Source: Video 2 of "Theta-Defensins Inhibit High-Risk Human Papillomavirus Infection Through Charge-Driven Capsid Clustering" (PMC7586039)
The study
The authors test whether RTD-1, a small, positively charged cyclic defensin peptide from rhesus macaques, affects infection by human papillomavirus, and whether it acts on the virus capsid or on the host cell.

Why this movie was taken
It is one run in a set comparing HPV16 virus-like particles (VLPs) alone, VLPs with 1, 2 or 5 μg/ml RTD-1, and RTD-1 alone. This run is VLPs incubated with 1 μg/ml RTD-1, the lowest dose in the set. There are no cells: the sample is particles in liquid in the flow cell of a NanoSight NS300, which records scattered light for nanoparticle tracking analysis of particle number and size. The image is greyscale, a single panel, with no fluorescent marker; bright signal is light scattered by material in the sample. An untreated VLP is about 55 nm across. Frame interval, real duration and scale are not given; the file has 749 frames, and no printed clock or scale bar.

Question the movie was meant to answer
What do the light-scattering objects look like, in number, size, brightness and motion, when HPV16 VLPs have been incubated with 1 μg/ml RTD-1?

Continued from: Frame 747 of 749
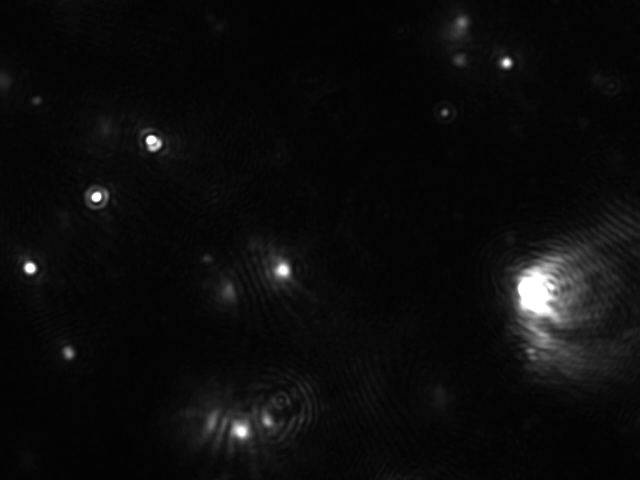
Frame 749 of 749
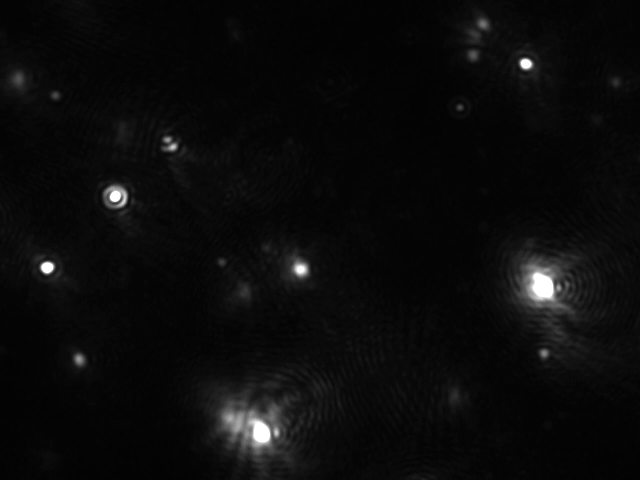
Small particles betray themselves here by their sideways steps. In this last step, several dim particles shift across the flow, some one way and some the other, while the bright compact ones stay almost on their flow lines. Uniform drift cannot do this, whereas Brownian motion can. One step is a small sample, however: over longer stretches of the movie the larger bright spots wander only about 15% less than the dim ones, so motion supports a size difference only weakly. Brightness and lobed shape are the better reasons to call the largest ones multi-capsid clusters.

The mid-channel clump's core shrinks and its glare recedes, uncovering a separate dim particle below, which supports a pass rather than capture. Upstream, a saturated cluster dims into two or three touching spots while its round, ringed neighbour hardly changes, as expected if a lumpy body turned. Low in the channel, the bright scatterer's glare swallows the ringed particle, so contact or pass stays undecided.

The movie ends with mobile small particles beside ready-made clumps and no clear binding or break-up. Beside the VLP-only run, this run has far fewer faint compact spots and far larger saturated clumps, which fits capsids having been gathered into clusters before imaging.

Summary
HPV16 VLPs are rigid L1 shells of about 55 nm that should diffuse independently unless something holds them together. RTD-1 could do this by neutralising surface charge or bridging capsids. Here the suspension flows through the channel, so each moment samples new particles.

From frame 1 the sample is mixed: compact, often saturated scatterers, probably multi-capsid clusters, sit among much dimmer particles. Particles wander across the flow as diffusing bodies would, and one small particle reverses direction (frames 719–747); over the movie the larger bright spots wander only slightly less than the dim ones. Large scatterers arrive already bright, for example at frames 95, 293 and 387; the largest cross from about frame 613 to 735. Many switch between one core and several lobes without shedding pieces (frames 149–199, 661–747), which fits lumpy bodies tumbling. Close pairs often pass and part (frames 293–325, 519–567, 601–661), although some overlaps stay unresolved (frames 437–507, 685–735). No clear assembly or break-up occurs in view.

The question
After incubation with 1 μg/ml RTD-1, the objects are few enough to resolve individually, roughly ten to twenty conspicuous ones per field, ranging from faint spots to huge saturated masses (frames 95, 387, 663, 687, 749). All drift with the flow; many jitter, and the brightest flicker and tumble.

The companion runs give this meaning. VLPs alone show about 35 isolated faint compact spots per frame, against about 7 here, 2 at 2 μg/ml and essentially none at 5 μg/ml. The number of saturated objects is similar, about five, but they become much larger: a saturated mass bigger than anything in the VLP-only run is present in over a quarter of frames here, over half at 2 μg/ml and most at 5 μg/ml. RTD-1 alone at 5 μg/ml is nearly empty, so peptide by itself does not make these objects. The simplest reading is that RTD-1 already clusters part of the VLP population at the lowest dose, and more with dose. These are single runs, with dilution and camera settings not given, and some bright compact particles exist without peptide.

Saturation, defocus, interference and the missing scale prevent sizing by eye, and single VLPs may be too faint to see.

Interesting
1. The lowest dose looks like a midpoint: faint particles are depleted but not gone, and giant clumps coexist with them. Peptide may load capsids unevenly, or clustering may be cooperative. I am fairly confident of the mixture and of its difference from VLPs alone, not of the mechanism. Separate the fractions by sedimentation and measure RTD-1 per L1, with untreated VLPs as control.

2. Close passes did not visibly produce joining, so the clusters probably formed before imaging. They may have stopped growing once peptide was used up, or the particles may simply have passed at different depths. Confidence is low. Follow clustering by dynamic light scattering from the moment of mixing, then add fresh VLPs or RTD-1, and add salt or dilute to test charge dependence and reversibility. Fresh HPV16 VLPs can have little net charge and weak repulsion (PMC4757414), so the buffer matters.

3. Strong scatterers flicker and change lobes repeatedly (frames 661–749), suggesting irregular clumps rather than compact spheres. α-Defensin HD5 instead stabilises single HPV16 capsids (PMC6755940), so RTD-1 may act differently. Confidence is moderate for tumbling, low for packing, because interference can mimic lobes. Use cryo-EM for cluster architecture and depolarised light scattering, without flow, for rotation.

